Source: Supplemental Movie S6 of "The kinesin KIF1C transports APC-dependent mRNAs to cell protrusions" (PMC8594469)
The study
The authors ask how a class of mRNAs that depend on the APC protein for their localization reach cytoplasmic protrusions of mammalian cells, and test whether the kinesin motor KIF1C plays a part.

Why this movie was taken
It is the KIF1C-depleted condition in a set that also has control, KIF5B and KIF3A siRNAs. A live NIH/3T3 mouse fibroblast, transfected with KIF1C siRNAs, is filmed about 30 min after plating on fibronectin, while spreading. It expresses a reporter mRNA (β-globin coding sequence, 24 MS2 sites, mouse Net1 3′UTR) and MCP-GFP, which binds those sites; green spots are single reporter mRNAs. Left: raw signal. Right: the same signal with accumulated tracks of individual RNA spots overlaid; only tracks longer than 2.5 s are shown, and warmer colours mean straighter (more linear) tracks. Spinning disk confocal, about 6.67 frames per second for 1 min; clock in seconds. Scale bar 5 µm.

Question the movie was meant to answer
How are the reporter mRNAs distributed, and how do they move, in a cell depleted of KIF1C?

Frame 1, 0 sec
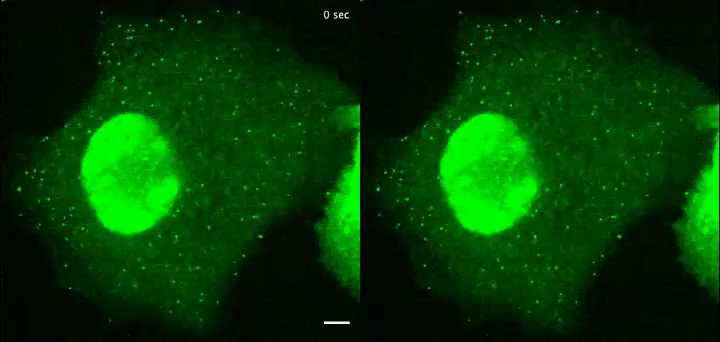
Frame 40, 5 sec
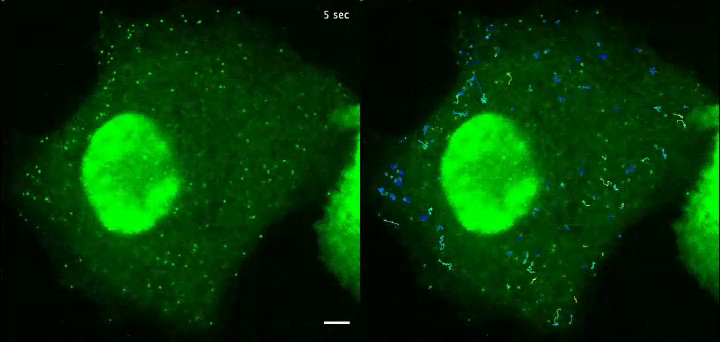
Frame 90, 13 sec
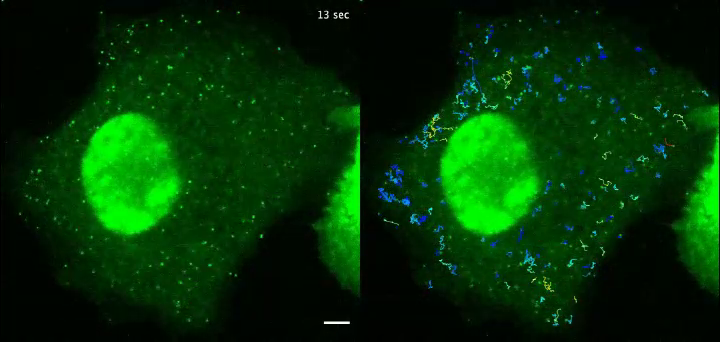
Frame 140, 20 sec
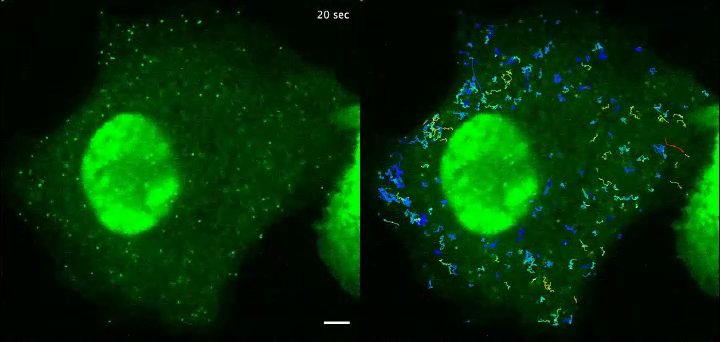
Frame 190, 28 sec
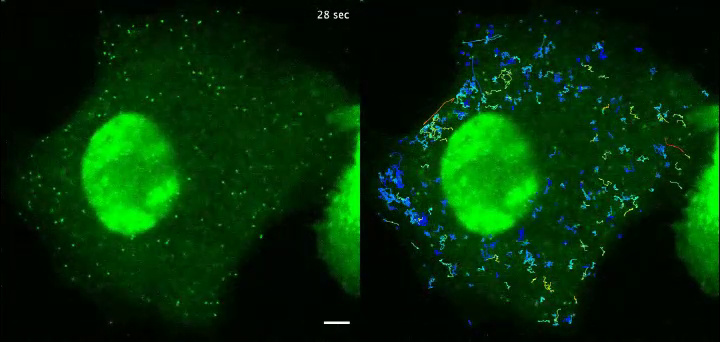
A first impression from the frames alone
Edge mRNAs stay nearly immobile although the edge is not enriched: retention may be separable from KIF1C-driven delivery. Reporter mRNAs near the edges and in the outer corner form pinpoint tangles, while deeper mRNAs roam. One spot at the concave edge keeps its place all minute. mRNAs arriving at margins at about 17 and 27 s stop and stay. Earlier measurements in these notes gave about 0.06 µm² spread in 2 s within 3 µm of the edge, against 0.4 µm² deeper, as in the control. If this is anchoring, depletion removed supply and left capture sites working and underfilled. That two-step reading goes beyond asking whether KIF1C moves the mRNA. The low mobility is seen; anchoring is inferred, and thin, actin-rich cytoplasm could also slow the mRNAs.

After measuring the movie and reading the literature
Edge mRNAs stay held with less delivery motor
In one cell depleted of the KIF1C motor, fewer messenger RNAs gather at the cell edge, yet at any moment most of those tracked there sit almost still, much as in one control cell; in one cell without microtubules the stillness is gone, but whether something holds the RNAs, or the surroundings simply slow them, is untested in depleted cells.

Not tested, and needed: nocodazole in KIF1C-depleted cells, a reporter without the localization element, and more depleted cells. Everything below rests on one cell per condition.

When fibroblasts spread, Net1-type mRNAs travel outward on microtubules and collect at the rim. The first reader noticed that in a KIF1C-depleted cell the rim is not enriched, yet mRNAs near it hardly move, and proposed that holding is separate from delivery.

The stillness is real. Within 1.5 µm of the edge the mean square displacement over 2.1 s is 0.030 µm², against about 0.57 µm² at 5-12 µm. Injected diffusing spots at the same edge read as mobile, so tracking and confinement do not produce it. One concave-edge spot keeps its place for 400 of 400 frames. Arrivals are mixed: 4 of 8 followed runs stay, 4 roam on.

Compared with control, occupancy falls more clearly than retention. Immobile mRNAs per area are 1.7-4.1 times fewer. Release is 0.0085/s (10 events) against 0.0109/s (35), with overlapping intervals. The immobile share within 3 µm is 0.73 against 0.78 by window, but 0.41 against 0.56 when each track counts once, and capture is nominally lower. So release is not detectably faster, but a moderate loss of holding cannot be excluded. KIF5B and KIF3A cells differ from control by as much.

Is this anchoring, or thin cytoplasm? Within the depleted cell the two cannot be parted. In nocodazole the slow rim is gone, even at equal haze; in cytochalasin D it remains. Tracking in nocodazole is poorer: injected bright static spots read immobile in 72% of windows, against 15% for real spots, and dim ones were mostly missed. This points to microtubules, in cells with normal KIF1C. Plus-end capture through APC is inferred.

The paper draws rim tracks before and after nocodazole (Fig. 3C) but pools them as short/diffuse. Figs 4, S3 and S4 do not split tracks by edge distance. It notes that single mRNAs remain in depleted protrusions, yet suggests that KIF1C may become the anchor of clusters. Static edge mRNAs are known for these reporters and for MAP1B. I found no report of edge retention measured after KIF1C loss.

Deciding test: Net1 and control-UTR reporters in depleted cells, before and after nocodazole, edge dwell time over many cells. If nocodazole frees the Net1 mRNA and the control reporter is never held, retention is a separate step; if both are equally still, it is only the cytoplasm.

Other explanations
1. Thin cytoplasm slows any mRNA, about 0.25. For: in S6 mobility follows haze as well as edge distance (Spearman 0.48 and 0.46; the two correlate 0.86); thin cytoplasm beyond 3 µm is also slow (0.56 immobile at haze 0.3-0.5); at haze 0.7-0.9 S6 edge windows are only 0.20 immobile (n 20), like deeper ones, 0.22. Against: thin nocodazole cytoplasm is mobile, cytochalasin D does not free the edge, and control edge mRNAs in bright cytoplasm (haze 0.9-1.2) are 0.87 immobile (54 windows) against 0.26 deeper. The first two come from drug-treated cells with normal KIF1C; within S6 this rival is not excluded.
2. Residual KIF1C, or KIF1C as anchor, about 0.15. For: knockdown is incomplete, authors propose a motor-to-anchor switch, by-track share and capture are lower in S6. Against: release not faster and window share overlaps.
3. Old cargo held since before spreading, no working capture, about 0.05. For: 17 of 58 immobile edge tracks last over 55 s. Against: 13 mobile-to-immobile changes.
4. Tracking or geometry artefact, about 0.05. Against: injected diffusers at the edge read mobile; result stable to cut-off and edge definition.

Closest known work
Nearest: PMC8594469 (source, opened): same cells and movies; delivery needs KIF1C; cites Mili 2008 for stable anchoring; suggests KIF1C may anchor. New here: mobility, release and capture near the edge in the depleted cell against control.
PMC6639073 (eLife 2019, passages opened): most reporter RNAs static or oscillating; nocodazole retracts protrusions and removes peripheral granules. No KIF1C depletion in passages read.
PMC12700784 (smLiveFISH, passages opened): MAP1B mRNAs run to the edge and stay relatively static. Same behaviour, other mRNA; no motor depletion in passages read.
PMC12002053 (KIF1C-CNBP, passages opened): speculates that an RBP switch from CNBP to MBNL could anchor RNA at the membrane while keeping KIF1C.
PMC11294625 (KIF1C condensates, passages opened): knockout mislocalizes RAB13 mRNA; no live mRNA mobility in knockout in those passages.
PMC10256740 (MBNL, passages opened): granules both motile and anchored, zinc fingers bind kinesin, C-terminus linked to membrane docking; other system.
PMC5125753 (bicoid, abstract opening only): transport and anchoring separated, anchoring independent of microtubules.

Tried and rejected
Haze as the whole cause: disfavoured by nocodazole and control windows, not excluded within S6. Boundary confinement: injected diffusers read mobile. Dependence on cut-off or mask: not found. Equal immobile share in S6 and control: holds by window, not by track, so the claim was narrowed. All arrivals stop and stay: rejected, 4 of 8 roam on. First script failed on an import. First cytochalasin mask missed the thin lamella and was remade.

